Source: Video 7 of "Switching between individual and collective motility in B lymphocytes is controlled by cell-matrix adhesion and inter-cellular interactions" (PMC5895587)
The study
The authors film human B lymphocytes (the EBV-transformed JY line and primary blood B cells) on surfaces coated with collagen IV or fibronectin, and test how the coating and contacts between cells relate to movement, alone and in groups.

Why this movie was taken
It is part of the chemotaxis tests. JY cells, with no inhibitor mentioned, sit in a chemotaxis chamber with a gradient of the chemokine CCL19, 500 ng/ml at the top and 0 at the bottom. Bright-field images (grey) carry computed colour masks: red, individual cell; green, cluster of 2 to 5 cells; blue, cluster of 6 or more. The colours are size classes, not fluorescent markers. The opening title card says collagen IV and "Recording length: 12h". A fibronectin sequence may follow; the coating in the last frame is not labelled. The methods give one image per 30 s, 5x objective, starting after 5 h. Scale bar 100 µm.

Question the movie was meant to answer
How do single cells and clusters of different sizes move relative to the CCL19 gradient, and does this depend on the coating?

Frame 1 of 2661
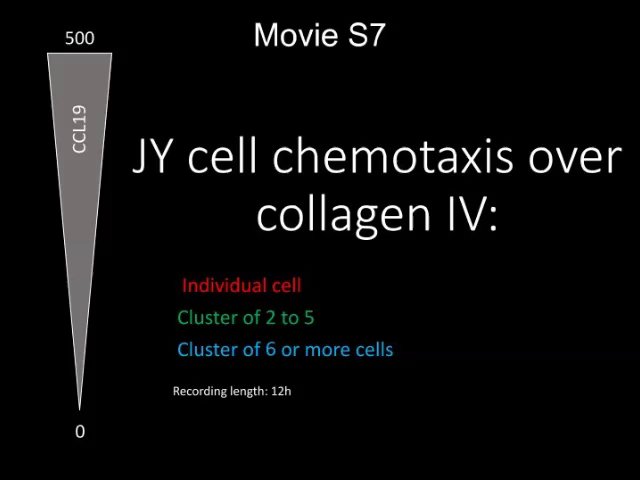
JY cells are EBV-transformed human B lymphocytes, and here they meet two cues at once: a collagen IV surface underfoot and a CCL19 gradient in the medium. In other work, CCL19 acts through CCR7, a Gi-coupled receptor that EBV induces in B cells. A cell with more occupied receptors on one side polarises actin assembly there, contracts its rear with myosin and crawls up the gradient. Integrins can grip matrix proteins and supply traction. JY cells also stick to one another, classically through LFA-1 binding ICAM-1, so they can travel alone or as clusters.

The experiment asks whether group size changes gradient reading. A cluster spans a larger concentration difference than one cell and could pool its members' signals, but it must also coordinate their pulling and may be slowed by its own adhesions. Single cells, groups of 2 to 5 and groups of 6 or more are therefore scored separately, and coating may shift both adhesion and clustering.

No cells are visible yet: this card only sets out the design, with CCL19 falling from 500 to 0 ng/ml over a 12 h recording. Starting cluster sizes, motility and any directional bias remain unknown.

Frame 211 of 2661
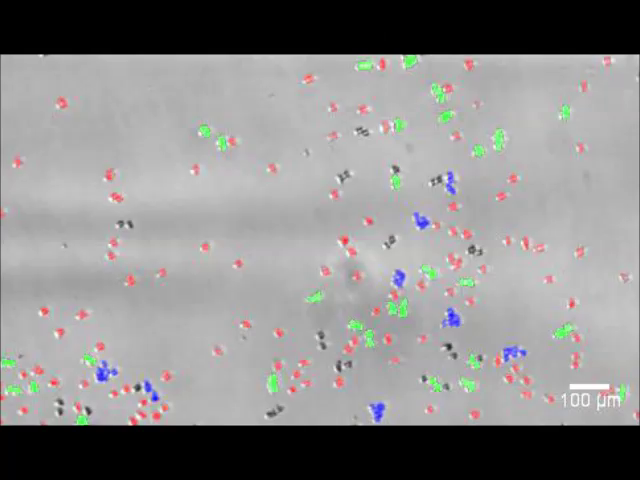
The JY cells are now visible as a mixed population: mostly individuals, with many groups of 2 to 5 and about eight of 6 or more. They stick to one another, but most have not been gathered into large aggregates. The big groups lie in the middle and low-CCL19 parts of the field, mostly among crowded neighbours, which suggests that local encounter rate helps set cluster size. LFA-1 and ICAM-1 probably hold them together, though division could also contribute adjacent cells. Some paired or grouped cells carry no size mask, so the scoring is incomplete.

The larger clusters reach roughly 50 µm across, so each samples a wider slice of the gradient than one cell does. Whether they use that advantage is unknown. The sparser high-CCL19 side does not show that cells avoid the chemokine: uneven seeding could explain it, and with no earlier cell image, neither movement nor cluster assembly can be read yet.

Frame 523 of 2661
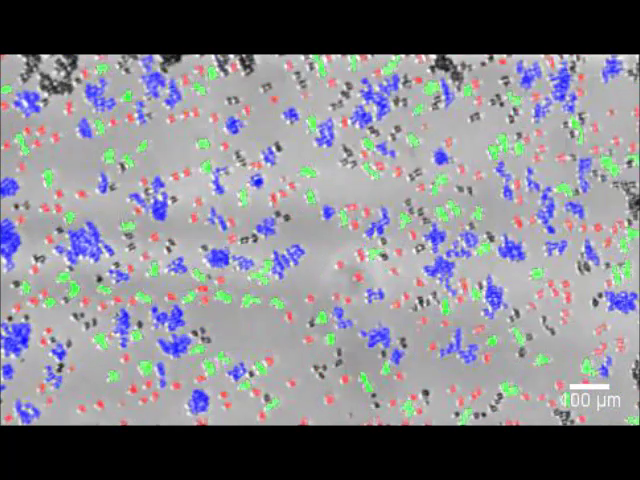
The JY population is filling the field, and filling it toward CCL19: the sparse high-chemokine side is occupied progressively after the low side, then packed aggregates build up along its border. Scored cell area rises nearly fourfold, too much for division within a 12 h recording, so cells must have entered from outside. Probably they crawl in from the low-CCL19 side using CCR7 signalling. From image to image, objects of every class drift up-gradient on average with no sideways bias: groups of 6 or more by about 6 µm per 12 min, singles by about 3 µm. That supports directed movement of groups as well as individuals, although spreading down a cell-density gradient could look similar, and crowding makes some links between images wrong, which understates the bias of singles most.

Crowding also favours clustering. Groups of 6 or more rise from about eight to nearly sixty, the largest exceeding 100 µm, probably through collision and adhesion as well as arrival of preformed groups. Many singles persist beside them, so aggregation is incomplete. Several border aggregates are unmasked, so the largest groups are under-scored.

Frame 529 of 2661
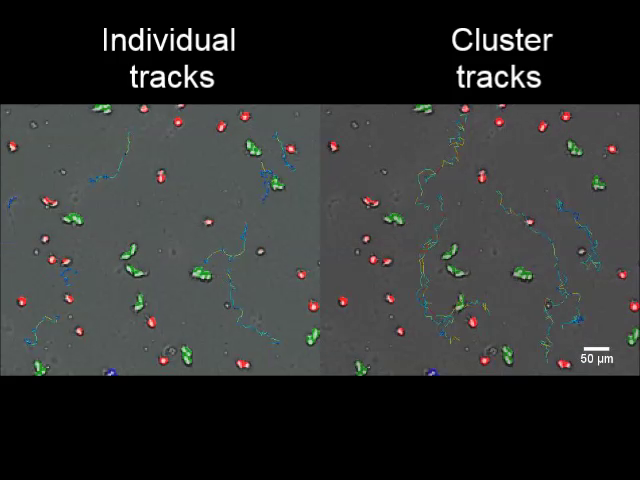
JY clusters seem able to travel as units: in this new, sparser field, shown twice with the paths of singles and groups overlaid separately, several cluster paths cover roughly 200-350 µm, mostly along the gradient axis if its orientation is unchanged. The drawn single-cell paths are generally shorter and more varied in heading, though a few are also long. Adhesion between members may average out individual turns, or shared CCR7 signalling may steady polarity. Alternatively, singles lose their identity on joining groups, cutting their paths short, and the paths shown may be selected.

Direction is unresolved, because the lines do not end at visible cells. Nearly all current groups have 2 to 5 cells, so large aggregates are hardly tested. The low density reflects a different sequence, not dispersal. Its coating is unlabelled but most likely still collagen IV, because no new card has intervened.

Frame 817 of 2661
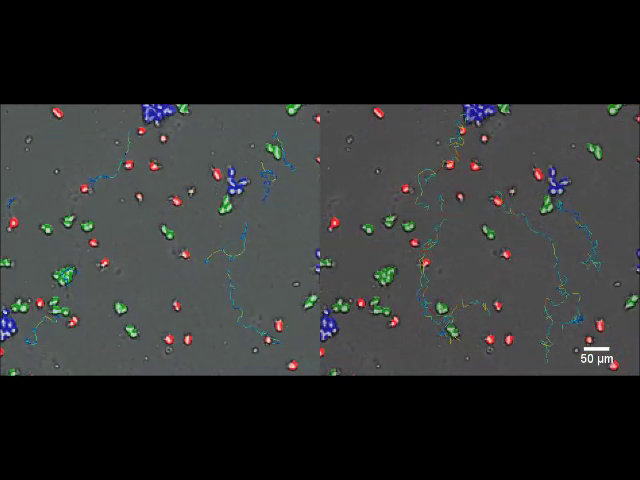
Large JY clusters climb the CCL19 gradient as units and fuse on the way, if the gradient orientation is unchanged. One compact group, scored at times as 2 to 5 and at times as 6 or more, rises roughly 200 µm from the low-CCL19 part until it lies against another large group. The two then merge into one body of nearly their combined size, which rises about another 90 µm and has now reached the high-CCL19 edge. Probably LFA-1/ICAM-1 contacts hold the members together while CCR7 signalling biases their protrusions.

Size classes are unstable: other large groups appear, lose members or cross the scoring threshold and return, so aggregation stays partial and singles persist. Individuals ascend too. At least two singles begin at the low-CCL19 ends of drawn paths and follow them upward, one for about 130 µm, which identifies the low ends as starts. On average, moving singles and small groups both drift up-gradient here, and small groups are not clearly faster, so singles and clusters still cannot be ranked from this field.

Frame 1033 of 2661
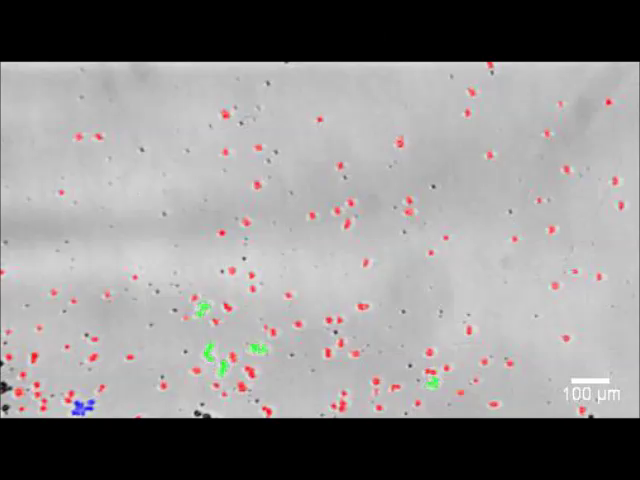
On fibronectin, the coating now named on a new title card, JY cells are mostly solitary: roughly a hundred singles, about five groups of 2 to 5 and one of 6 or more. The early collagen IV field already held many small groups and about eight large ones. Fibronectin may therefore favour cell-substrate over cell-cell adhesion, probably through integrins such as α4β1 or α5β1, or slow the crawling that brings cells together. Lower seeding or an earlier time point could also explain it.

All scored groups lie in the crowded low-CCL19 part, again fitting encounter-limited clustering. Singles reach nearly the high-CCL19 edge, but with no earlier fibronectin image this shows occupancy, not chemotaxis. Dark clumps at the low-CCL19 border carry no mask, and some touching cells are scored as individuals, so clustering is underestimated.

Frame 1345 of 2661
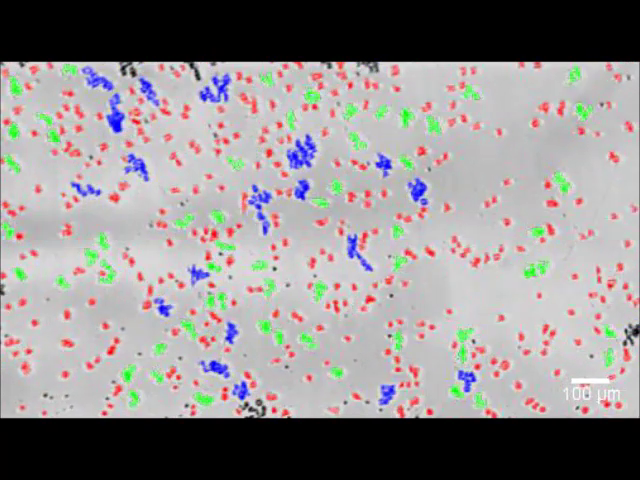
On fibronectin, JY cells invade toward CCL19 much as they did on collagen IV: singles thicken first on the low-chemokine side, then occupy the whole field, and scored cell area rises more than fourfold, again pointing to entry from outside. Biased crawling through CCR7 probably contributes, because every class drifts up-gradient from image to image with little sideways bias. Groups of 6 or more gain about 9 µm per 12 min and singles about 4 µm, nearer 7 µm for well-separated singles, so much of the apparent difference may come from mislinked cells in crowds. Spreading down a cell-density gradient could still add to this. The right flank stays sparser at every CCL19 level, so supply or seeding is also uneven.

Clustering follows crowding. Large groups are rare at first, then concentrate in the low-CCL19 half, and later about nineteen are spread through the field, with unmasked aggregates at the high-CCL19 border. Many are branched or chain-like, and one was briefly ring-shaped, suggesting loose adhesion and continual rearrangement. The early scarcity of groups therefore probably reflected low density, and fibronectin clearly permits clustering.

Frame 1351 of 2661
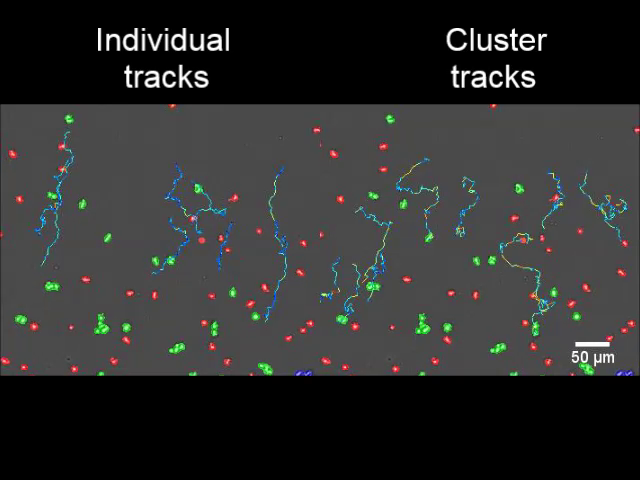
On fibronectin, JY cells seem to alternate between straight runs and local wandering. This sparser field, probably still the fibronectin series, is shown twice with selected paths. Two single-cell paths span about 200 µm along the gradient axis and others are shorter. Cluster paths share that axis but include sideways detours and loops, so joining a group does not reliably steady heading. Members probably compete over polarity as contacts and traction shift. This weakens my suggestion from collagen IV that adhesion averages out turns, although the few paths may be selected.

Several cluster paths have their low-CCL19 end at a visible group of 2 to 5. If these are starting positions, the groups go on to ascend, which would fit CCR7 guidance; if they are endpoints, the groups descended. Path shading has no key but may encode speed: it often changes on straight stretches, more so in clusters, hinting at bursts. Groups of 6 or more are hardly tested here, and the lower density reflects a new sequence.

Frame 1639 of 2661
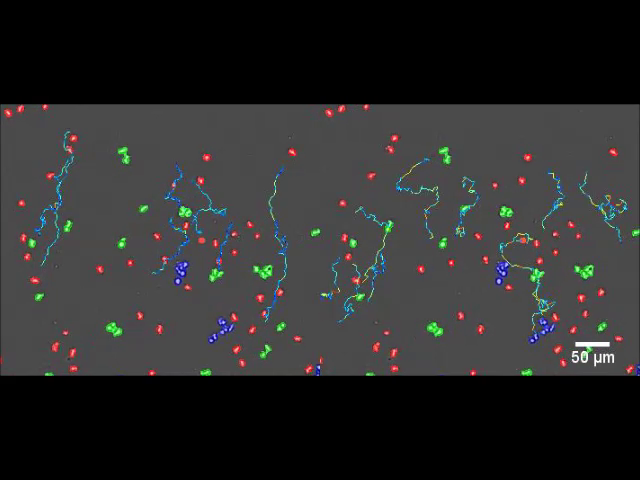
On fibronectin, JY clusters of 2 to 5 climb the CCL19 gradient as units, if the stated orientation holds. One group, initially at the low-CCL19 end of a drawn path, retraces that path: it ascends, slips sideways, nearly stalls, then climbs again and passes the path's upper end, gaining about 120 µm. This settles my earlier start-or-end question for that path: the low end is its start. The members probably rebalance polarity and traction during the detour, then CCR7 signalling restores an up-gradient bias. Drift in the medium fits the turn and stall poorly.

A second group climbs about 105 µm along another path, meets a smaller group in mid-field and joins it, so the pair is scored as 6 or more. The joined body edges further up-gradient, stretches and then splits back into groups of 2 to 5. Encounters during ascent thus build large clusters whose contacts may not last. Other groups of 6 or more come and go nearer the low-CCL19 side, partly through threshold scoring. Singles remain numerous without accumulating at high CCL19, and two tracked groups cannot rank the classes.

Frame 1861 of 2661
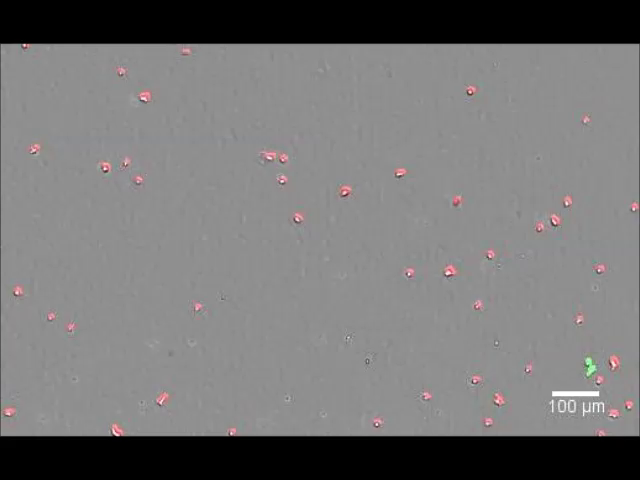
The subject is now primary human B cells on collagen IV, as a new title card states, and they are almost entirely solitary: about 45 singles, one group of 2 to 5 and none of 6 or more. Resting blood B cells generally carry less ICAM-1 than EBV-transformed lines, so LFA-1 probably has less to bind and chance contacts may not hold. Low density is an equally good explanation, because fewer cells meet; the only cluster lies in a locally crowded low-CCL19 corner.

Singles occupy nearly all gradient levels, with only slight excess on the low side. Blood B cells can express CCR7 without EBV, so they could read CCL19, but this one field shows position, not motion. Some cells are elongated, which hints at polarised crawling without giving direction. The card gives the gradient as 100 to 0 without units, against 500 to 0 ng/ml for JY cells, so cell type and chemokine dose may both differ.

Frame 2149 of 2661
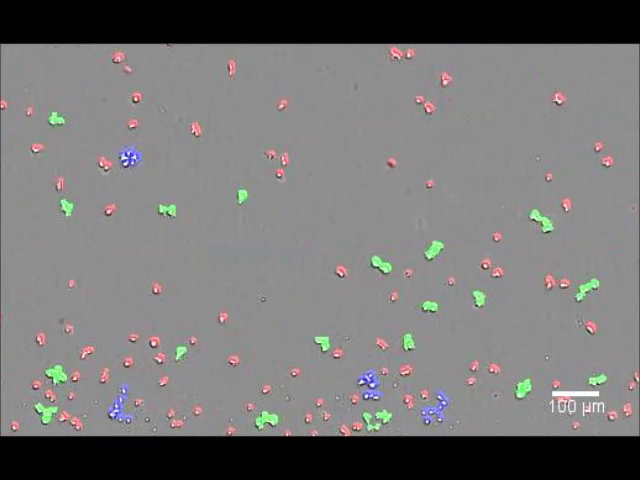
Primary B cells are moving into the field from the low-CCL19 side and turning out to be readily able to cluster. Singles roughly double, while groups of 2 to 5 rise from one to about twenty. Those groups appear first at the low-CCL19 border, then mid-field, then near the high edge, as expected if they ascend or assemble from rising cells. Singles and small groups both lean up-gradient by about 2-3 µm per 12 min on average, with a sideways lean of similar size, so the bias is weak.

Three closely spaced cells in the high-CCL19 half barely move throughout, so some cells are non-motile or firmly anchored. Their stillness makes image drift unlikely, but adherent cells could resist flow.

Groups of 6 or more appear at the low border, disappear, and return. High in the gradient, two smaller groups touch and fuse, and the joined group rounds up into a compact cluster that stays nearly in place, probably held by LFA-1/ICAM-1. Those near the border are looser and may reflect crowding. Low density therefore explains the initial scarcity of clusters better than weak ICAM-1 expression.

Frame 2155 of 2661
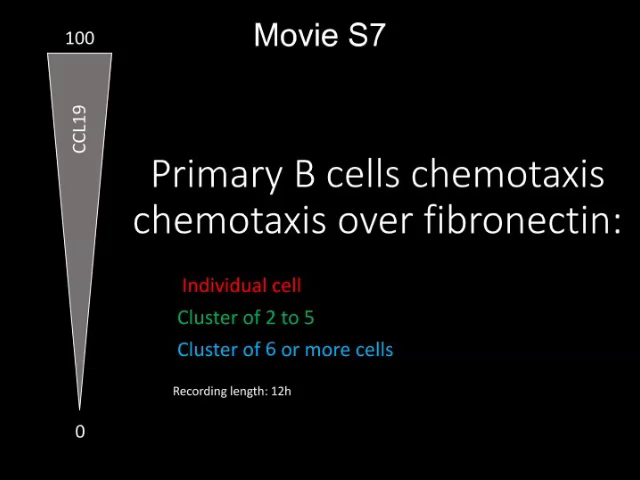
The experiment now turns to primary B cells on fibronectin, and no cells are visible on this title card, so it adds no evidence about movement. The change of coating tests whether the substrate alters how these cells climb or cluster. Blood B cells generally carry α4β1, which binds fibronectin, while their collagen-binding integrins are usually scarce. Fibronectin could therefore give them firmer traction and steadier crawling, or hold them so tightly that they move and meet less. CCR7 would probably supply the directional bias on either coating.

The card gives the same 100-to-0 CCL19 gradient (no units) and 12 h length as the primary-cell collagen IV card, so this pair is better matched than primary cells against JY cells. On collagen IV, primary cells ended as mostly singles with about twenty small and four large groups. Because crowding tracked clustering there, any coating effect must be judged at similar cell density.

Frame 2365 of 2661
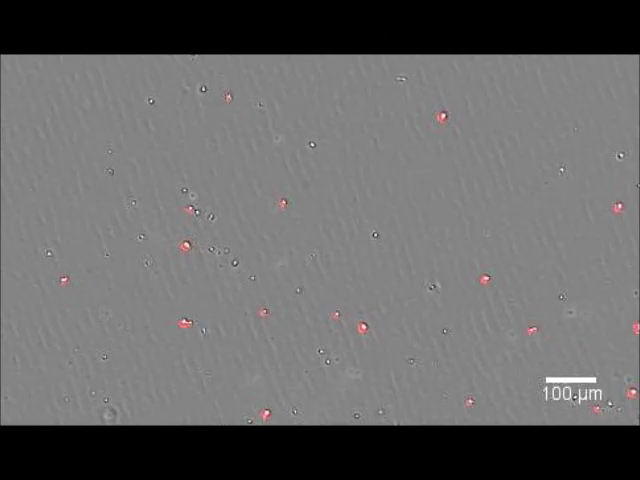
Primary B cells on fibronectin are sparse and solitary here: about eighteen scored singles and no scored cluster, against about 45 singles and one small group in the first collagen IV field. With so few neighbours, chance meetings should be rare, so this does not show that fibronectin prevents clustering.

The scored singles lie mostly in the middle and low-CCL19 parts, with only two in the upper third. That could reflect an early stage of entry from the low side, but a single field of this series cannot show direction.

The population also looks mixed. Many scored cells are larger, and some are irregular or elongated, suggesting that they are spread and polarised, probably using α4β1 for traction. Dozens of smaller round bodies at all CCL19 levels are unscored; they may be resting, weakly attached or dying cells, or debris. Some lie close together without forming a scored group, so nearness alone may not create clusters if these are inactive cells.

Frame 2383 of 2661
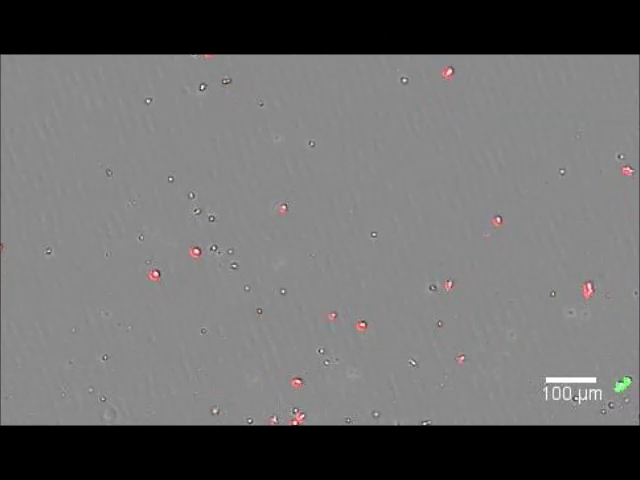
Some primary B cells are climbing the CCL19 gradient on fibronectin as individuals. In the right half, three well-separated singles advance roughly 75-120 µm toward high CCL19, two of them fairly steadily. On the left, another gains about 100 µm, then stalls. CCR7 probably biases their protrusions, with α4β1 supplying traction. Bulk flow is unlikely, because the small unscored bodies and a large single in the low-CCL19 half hardly move. That fits my guess that the small bodies are inactive, though a few briefly gain a mask, so scoring does not separate them cleanly. Other singles move sideways, so the bias is partial.

More cells enter at the low-CCL19 border, where several now touch. Near the low-side right corner, two adjacent singles become one scored group of 2 to 5, so fibronectin permits pairing even at low density. Farther up, another body is briefly scored as a group, then as a single. It may be a tight doublet or a spreading cell crossing the size threshold, so this is not evidence of splitting.

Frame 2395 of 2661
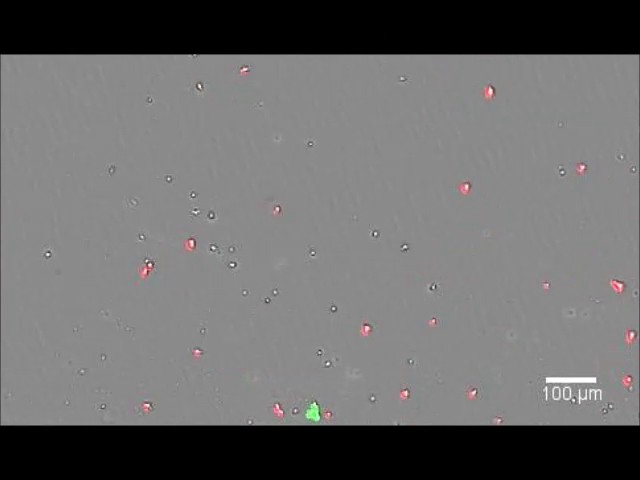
Primary B cells on fibronectin now show how provisional both contact and direction are. The pair in the low-CCL19 right corner soon separates: one member climbs roughly 70 µm while the other stays nearly put. Their adhesion, perhaps LFA-1/ICAM-1, was too weak to outlast the leader's traction, so that pairing was a brief encounter. At the low-side border, nearby singles apparently join into a chain-like group of 2 to 5, which then compacts and persists but does not climb.

Among singles, one in the right half gains about 65 µm, but another climbs briefly and then descends, the highest one turns back, and one crosses the gradient for about 90 µm. CCR7 guidance therefore looks like a loose bias on persistent wandering, and such divergent paths again argue against flow.

A large right-hand body changes from single to group and back while staying one compact object, as expected from spreading across the size threshold. One correction: a motile single probably loses its mask here, so unscored bodies are not all inactive.

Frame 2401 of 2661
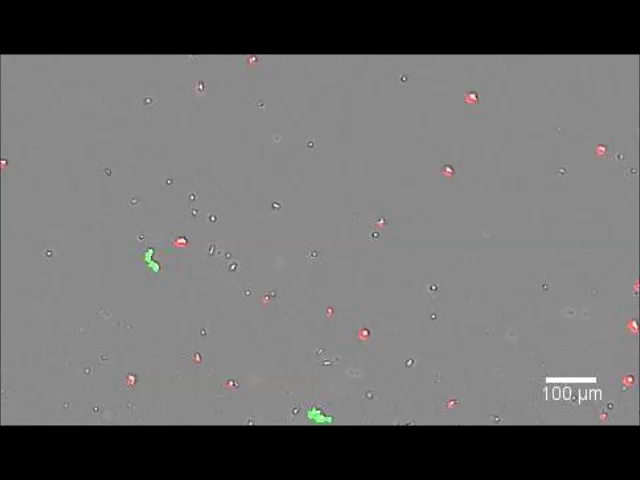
Primary B cells on fibronectin keep wandering with a partial up-gradient bias, while contact does not help the low-side group climb. Two right-hand singles each rise about 35 µm toward high CCL19 but veer to opposite sides. The highest right-hand cell drifts sideways and slightly down-gradient, and the large right-flank cell moves laterally. Such divergent headings again fit crawling, probably with CCR7 biasing protrusions that α4β1 anchors, rather than flow.

The chain-like group at the low-CCL19 border loosens from its compact form and lengthens along the border, apparently taking in its right-hand neighbour. Its members probably pull in different directions, so shape changes without net ascent. On the left, a single and a smaller body already touching it become a scored group of 2 to 5, so this is more likely a tightened contact than a new encounter.

Several nearly stationary small bodies gain or lose masks, so scored totals here are unreliable. One unscored mid-field body probably moved about 70 µm up and sideways and then became scored.

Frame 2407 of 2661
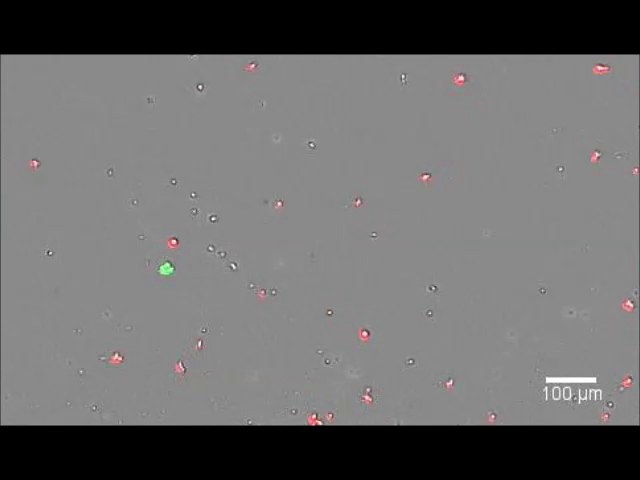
Primary B cells on fibronectin now show two groups tightening, and scoring that misses it. At the low border the chain contracts into a compact body of touching cells beside the field edge; it is scored as one individual, while a separate single, probably the right-hand neighbour it had just taken in, stands about 35 µm away. The group has therefore lost a member rather than come apart. Farther right, another single touches a stationary body; where it came from is unclear. On the left, the elongated group rounds into a compact mass and shifts sideways and slightly down-gradient, so closer contact again brings no ascent over this step.

Singles stay loosely biased. Several rise about 35-55 µm, including the top right-centre cell, yet another moves about 50 µm sideways and one enters laterally from the left flank. A cell new near the high-CCL19 edge probably crossed in from beyond it, so entry is not solely from the low side. Most small bodies stay put, again opposing bulk flow.

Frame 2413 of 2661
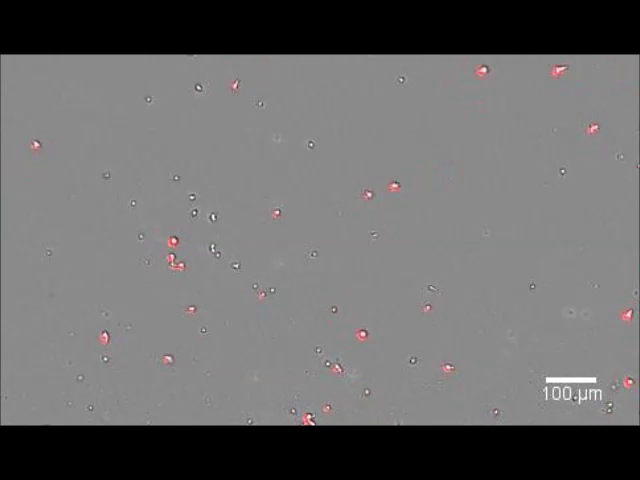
Contact between primary B cells on fibronectin changes shape without breaking, and brings no ascent here. The compact left-hand group opens into two elongated cells in an L shape, still touching but now scored as individuals. Its members probably polarised differently and pulled against their LFA-1/ICAM-1 contacts, which hold. The compact body at the low-CCL19 border likewise stays in place, still scored as one cell. The single touching a stationary body near that border has left, probably for another small body about 85 µm up and to its left. The body stayed put, as expected if only the motile partner generates traction.

Singles keep a loose bias: three rise about 40-55 µm, but the highest left-hand one descends about 50 µm. Near the high-CCL19 edge two approach each other laterally, one covering roughly 80 µm, perhaps because CCR7 desensitises or the gradient is weak there. If the 12 h recording plays evenly, each of these steps lasts about 15 min, so such displacements mean roughly 3-5 µm/min, a plausible crawling speed for a lymphocyte.

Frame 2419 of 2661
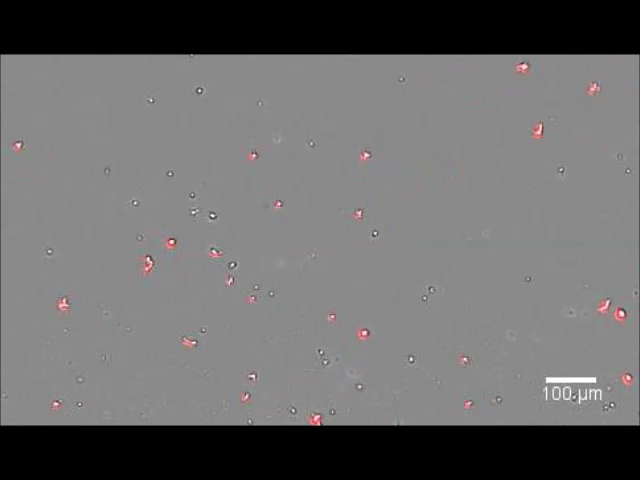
Primary B cells on fibronectin keep crawling persistently, but their headings fit the gradient less well this time. Near the high-CCL19 edge, the two cells that had been approaching each other do not stay together: one continues sideways for about 80 µm, while the other descends roughly 120 µm. The highest left-hand cell also descends, by about 135 µm, so reversal can last over successive steps. Receptor desensitisation or a shallow or decaying gradient there could free CCR7-driven motility from direction. Other cells still climb: one near the right flank gains about 80 µm, and one on the far left gains about 65 µm while veering outward. Stationary bodies nearby again argue against flow.

The left-hand pair draws together, then elongates and shifts about 50 µm sideways without clear ascent, first scored as a group and then as one cell. A cell entering from the right flank shows the same class switch, so size class alone does not report joining or splitting.

